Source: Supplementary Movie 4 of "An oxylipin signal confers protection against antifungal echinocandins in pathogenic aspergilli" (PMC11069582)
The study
The authors grow Aspergillus fumigatus and related species with echinocandins, drugs that inhibit the cell wall enzyme beta-1,3-glucan synthase, and test what the fungus's own signalling oxylipins do under this treatment.

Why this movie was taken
It is the combined-treatment member of a set of four made with the wild-type strain Af293 (vehicle only, oxylipin only, caspofungin only, both). Conidia (asexual spores) were placed in liquid YMM medium with 1 µg/mL caspofungin, an echinocandin, plus 10 µg/mL of the oxylipin 5,8-diHODE, at 37 °C in a 96-well plate. Single panel, greyscale phase microscopy with a 10X objective; no fluorescent marker or dye. According to the paper, loss of the normal diffraction of light together with a lasting stop in growth identifies a lysed germling. Images were taken every 15 min for 21 h, from 3 h to 24 h after inoculation. No clock is printed. Scale bar 100 µm.

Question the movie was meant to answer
How do conidia and the hyphae that develop from them grow, and do they stay intact, when both compounds are present?

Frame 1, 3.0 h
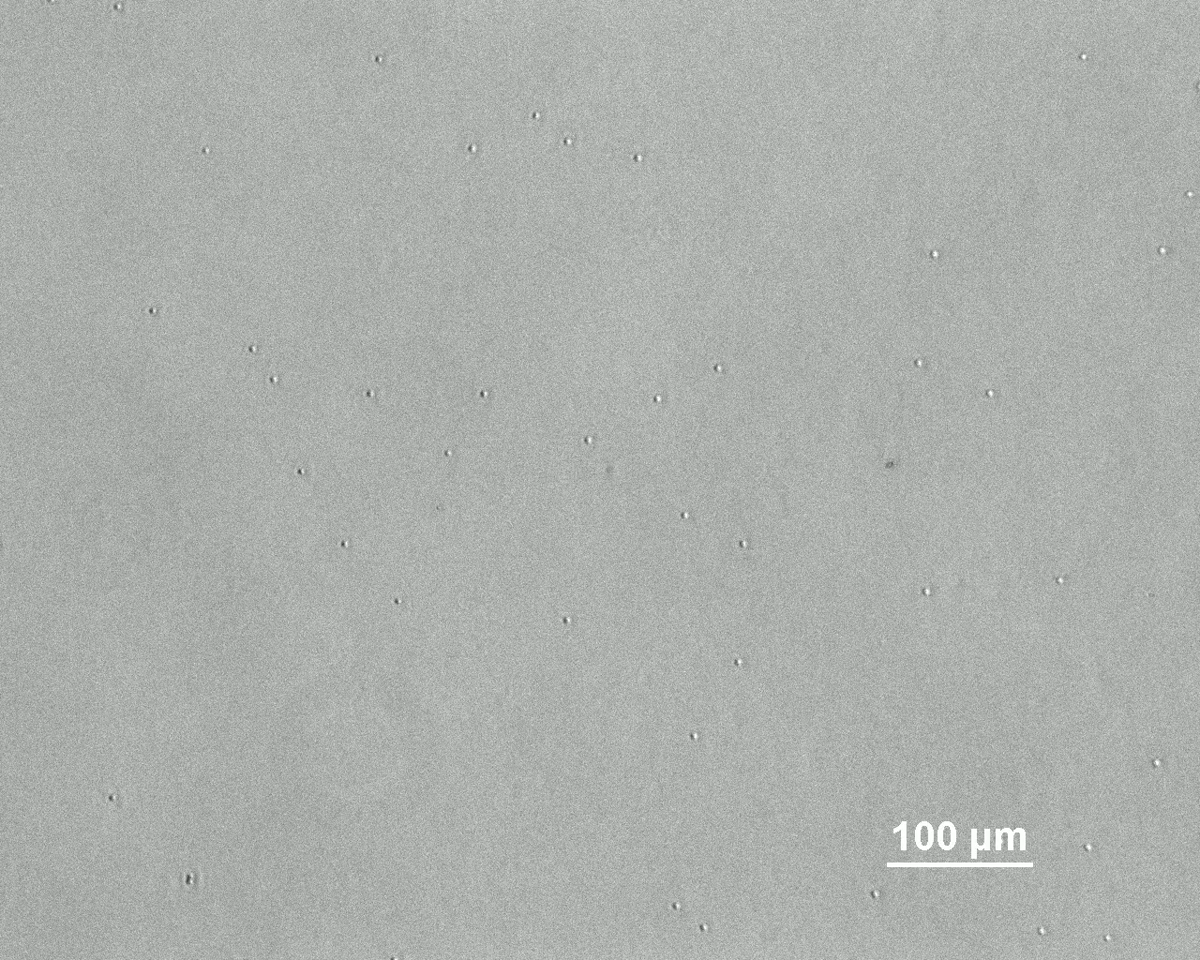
Each *Aspergillus fumigatus* conidium starts as a dormant, single-nucleus spore whose wall must be rebuilt as it wakes. In other work, conidia at 37 °C in nutrient medium rehydrate, shed their outer rodlet and melanin layers and swell evenly for several hours. They then pick one site of polarity and push out a germ tube. Turgor drives that tip forward, while vesicles deliver chitin synthases and the beta-1,3-glucan synthase Fks1, which lay down new wall at the apex. Caspofungin blocks Fks1, so the weakest point should be the growing tip and, later, new branch tips; the fungus can compensate with extra chitin, so the drug usually stunts hyphae and bursts tips rather than killing every cell (PMC4576100). The experiment asks whether 5,8-diHODE, an oxylipin the fungus itself makes and which induces hyphal branching (PMC7557911), changes that balance between survival and lysis.

At 3 h the conidia have not yet polarised: about forty lie scattered, nearly all singly, each a compact, refractile body a few micrometres across with no germ tube. Early swelling is probably under way but is too small to judge at 10X from one frame. With no tip growth yet, neither compound's effect on hyphae can show.

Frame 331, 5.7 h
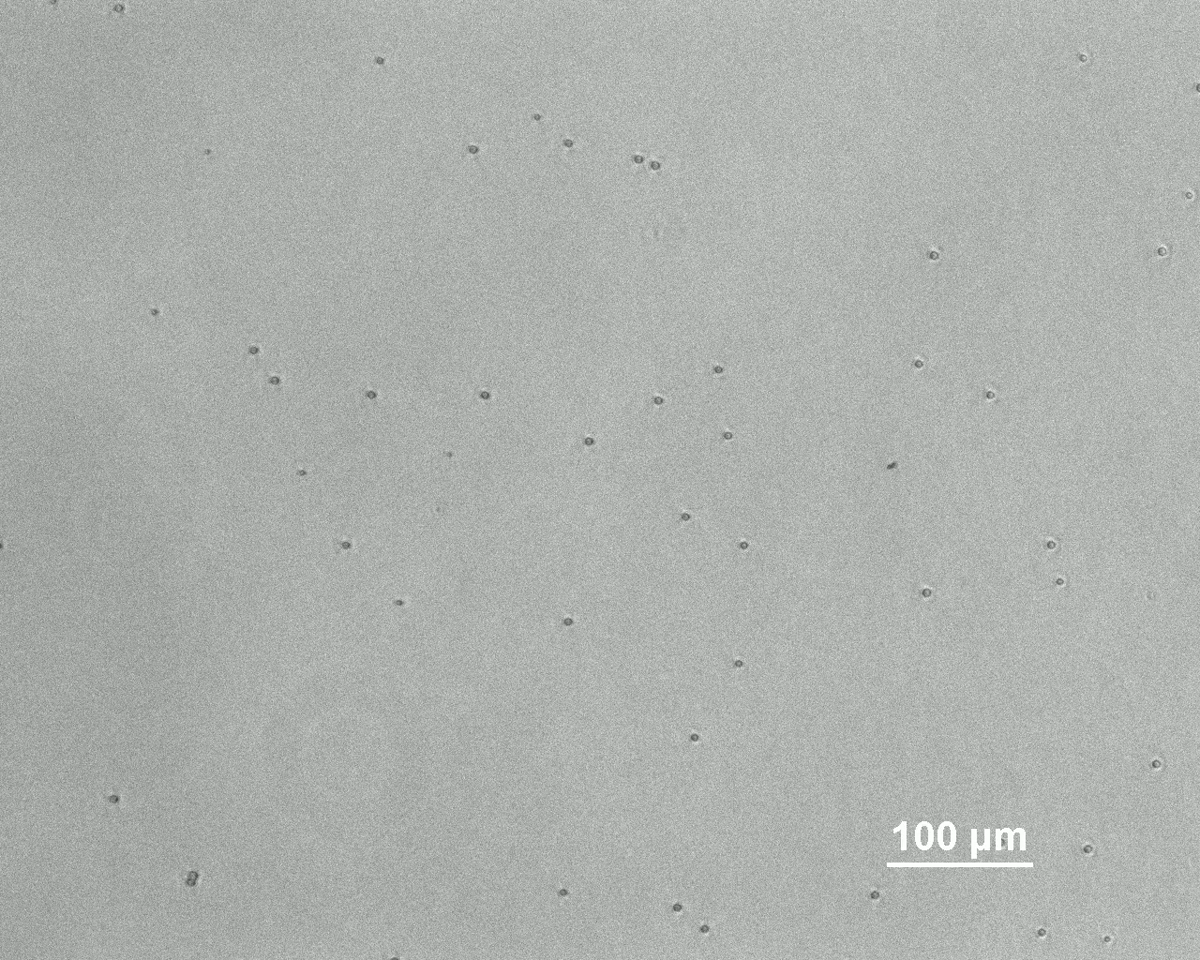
The conidia are in isotropic growth, expanding evenly before choosing a site for a germ tube. From about 4.2 h the rounded outline of a typical spore widens from roughly 5 to 7 µm by 5.7 h, most likely as water enters and the wall yields. The switch from bright to dark bodies between about 3.2 and 4.4 h says little about this: spores that hardly swell lose their brightness at the same time, and an inert particle sharpens too, so most of it is a focus shift. In other work, awakening spores do lose refractility as trehalose and other stored solutes are used up, but that cannot be read separately here.

No clear germ tube is visible. The conidia keep sharp outlines and contrast, so none looks lysed. Their walls are apparently stretching under turgor without bursting despite caspofungin, probably because expansion is spread over the whole surface rather than focused at a tip. A few extra spores appear between existing ones, having most likely settled from the medium rather than arisen by division.

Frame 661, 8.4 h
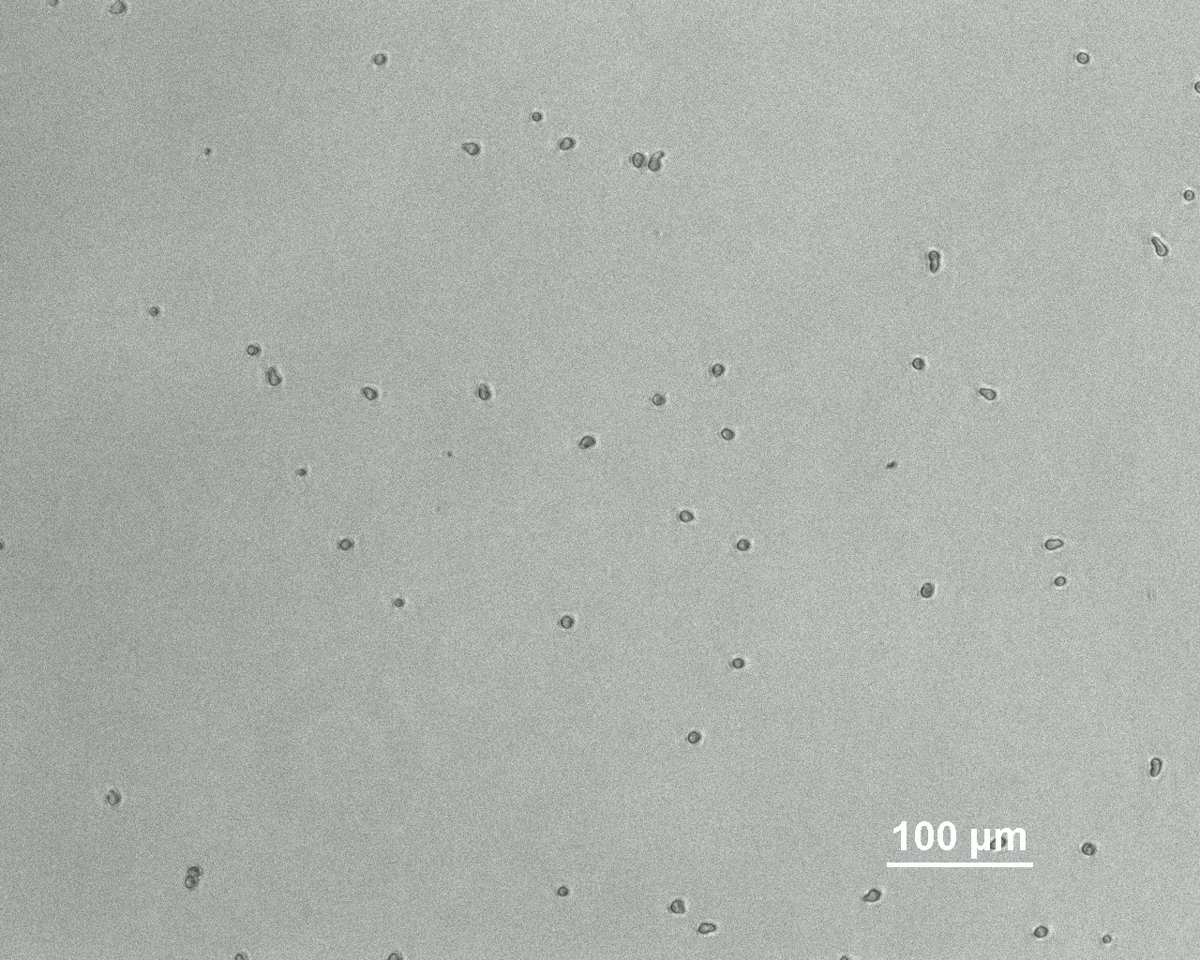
The conidia are switching from isotropic swelling to polarised growth. They enlarge as rounded cells until about 7.5 h, which supports the earlier reading of swelling. From then to 8.4 h roughly a third to a half break symmetry, becoming pear-shaped or extending one short, blunt germ tube; the longest germlings measure about 15-20 µm overall. In other work, Cdc42-type GTPases mark one cortical site, and actin then directs wall-building vesicles there, so turgor extends that patch alone.

Timing varies: some spores are still round and a few small bodies hardly change, probably dormant or inviable spores, or debris. The germlings stay sharply outlined and contrasty, with no sign of lysis, so caspofungin has not prevented polarity or first emergence here. Chitin and residual glucan probably hold the new apex. The stubby shape could reflect a weakened tip wall, but very young germ tubes often look this way. Wall synthesis is now concentrated at the apex, where caspofungin should bite hardest.

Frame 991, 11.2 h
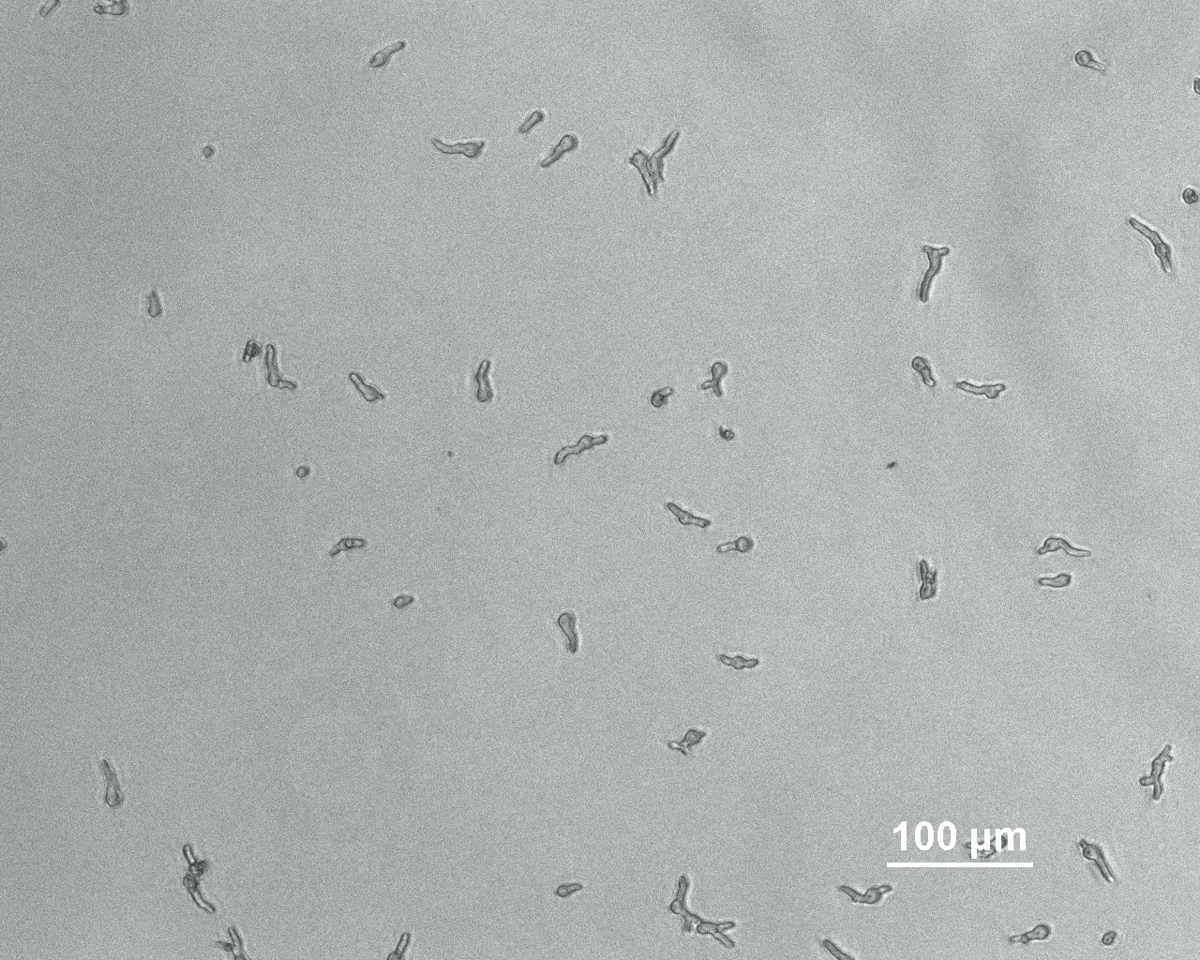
The germlings are now extending by sustained tip growth, and many are opening additional growth sites while the first tube is still short. Nearly all viable-looking spores have germinated; two early germlings have grown from about 15-20 µm to roughly 35-45 µm overall, while late spores lag. From about 10.3 h, second tubes appear, often from the opposite side of the spore, and a few cells fork near the tip or carry two short outgrowths at the spore end.

Second tubes are normal in *A. fumigatus*, but appearing this early on stubby, bent tubes suggests weak apical dominance: vesicles are probably redirected to new sites when a glucan-poor tip slows. 5,8-diHODE could also promote branching; this movie alone cannot separate the two.

One conidium fails as it polarises. It swells and begins a short tube until about 10.0 h, but in the next image its body has abruptly shrunk to a small dark remnant with a thin stub, and it does not grow again by 11.2 h. That suggests a burst at first emergence, where new wall is thinnest. All other germlings seem to hold: their outlines stay contrasty and tubes keep lengthening. Some small bodies I called dormant are late spores, now swelling or germinating.

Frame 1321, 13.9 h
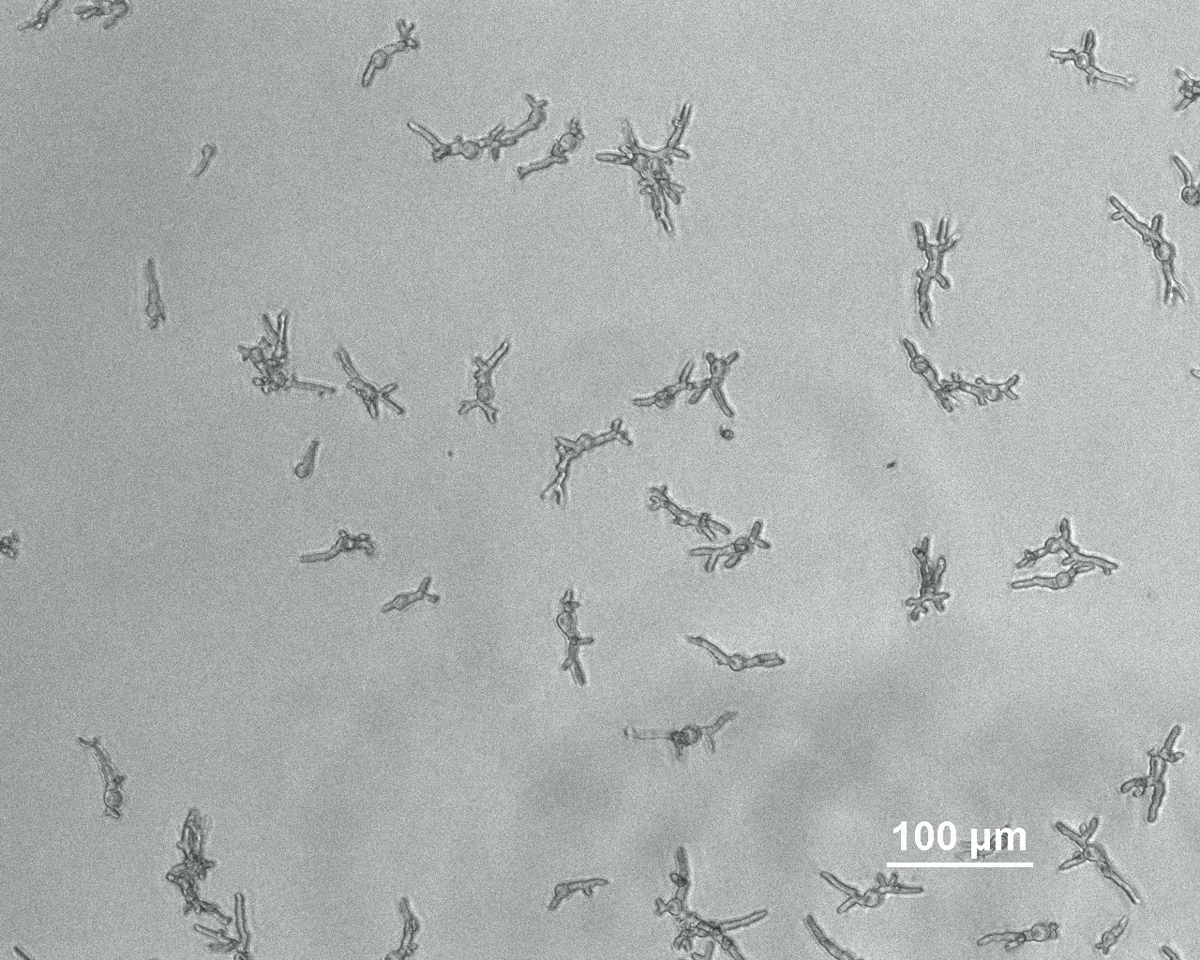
The germlings are now in a hyperbranching phase, multiplying growth sites while they lengthen. Those with three or more tips rise steadily from about a third at 11.2 h to half at 12.0 h and three-quarters by 13.0 h, by tip forking and by side branches from tubes and spore bodies, giving compact, antler-like forms. Total hyphal length per germling roughly triples, from about 20 to 60 µm, and one two-ended germling grows from about 45 to 85 µm, but the growth is shared among many short tubes. Repeated tip splitting strengthens the case for weak apical dominance: a glucan-poor apex probably cannot hold one stable vesicle supply centre, and polarity is re-established beside it. The oxylipin may contribute.

Each new apex is also a new wall-weak point, and one germling now fails at two of them. One of its tubes is still contrasty at about 13.5 h, then is a pale outline with a small blob at its tip in the next image. The opposite arm keeps growing until then and pales one image later, by 13.9 h. Loss this abrupt, with an empty wall left in place, fits lysis of both arms; the spore body keeps more contrast. Most others stay contrasty and grow, so widespread lysis has not begun. Two late round spores have also germinated.

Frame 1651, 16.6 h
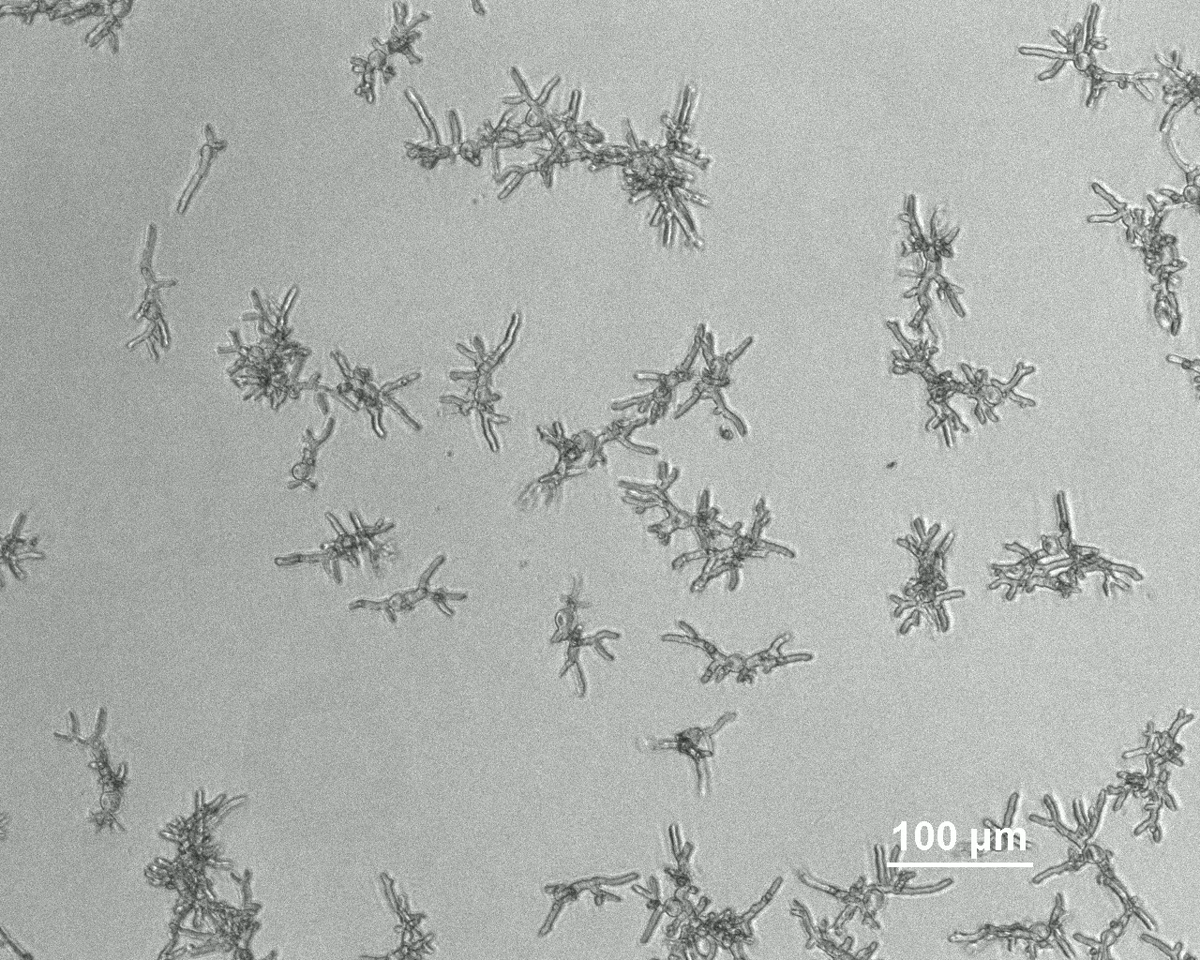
The germlings are now turning into dense, bushy microcolonies because new apices keep multiplying along hyphae and around spore bodies. Side branches fill in between older forks, and neighbours come into contact; nothing shows that they fuse. A late germling lengthens from roughly 25 to 60 µm and only then branches at its spore end, as another late one does, so late spores seem to repeat the same sequence. Continued extension implies that most cells keep turgor and build adequate wall, probably through chitin compensation and residual glucan synthesis.

Damage remains local but recurs, each time between two images 15 min apart. In the germling that lost both arms, the arms stay as pale outlines while new branches grow from the spore end, so part of the cell survives, probably behind a septum. A second germling loses contrast at one end near 15.0 h, its tube turning feathery while its other end goes on branching. One prong of a forked hypha shrinks to a thin wisp near 15.2 h as its sister prong continues. Near 15.9 h an arm about 40 µm long, growing until then, empties to a pale outline just as a neighbour's tip reaches it. In other work, caspofungin-lysed *A. fumigatus* tips often leave living compartments that branch behind the break (PMC12884456). No further whole germling is lost.

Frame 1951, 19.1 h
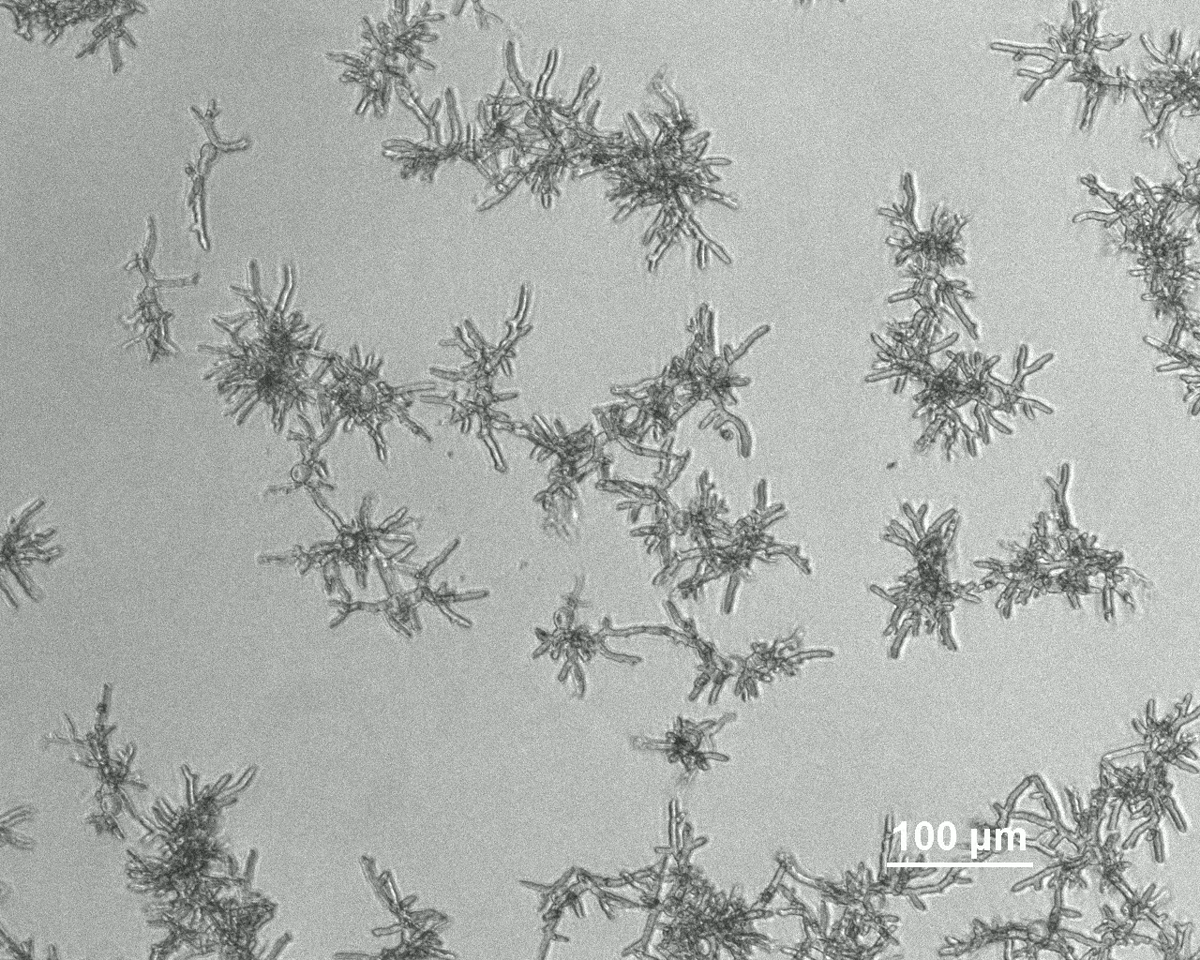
The microcolonies keep adding apices faster than they spread, so branching fills their interiors while the margins advance only modestly. One colony grows from about 85 to 115 µm across while its centre becomes densely packed. Sparse late germlings still extend: the smallest now spans roughly 100 µm and its spore-end arm has forked. Arms of several neighbours now meet, but contact does not show fusion.

Local damage is becoming more frequent, with at least five arms in different colonies lost between about 17.1 and 18.3 h. A branch at one edge of a large colony turns to a wispy outline near 17.4 h; at about the same time an arm of a small colony pales with cloudy material at its tip, as expected if its contents spilled; and a forked pair in another colony empties near 17.7 h. Such sudden, lasting losses beside branches that stay sharp point to lysis rather than defocus. In the first damaged germling a lower arm fades too, yet the spore end sprouts a compact star of new branches, and in the second a fan of branches grows beside the dead end. Septal plugging by Woronin bodies, which close injured pores in *A. fumigatus* (PMC5345055), could confine each burst and let living compartments rebranch, though no septum is resolved here. No whole germling is lost in this interval.

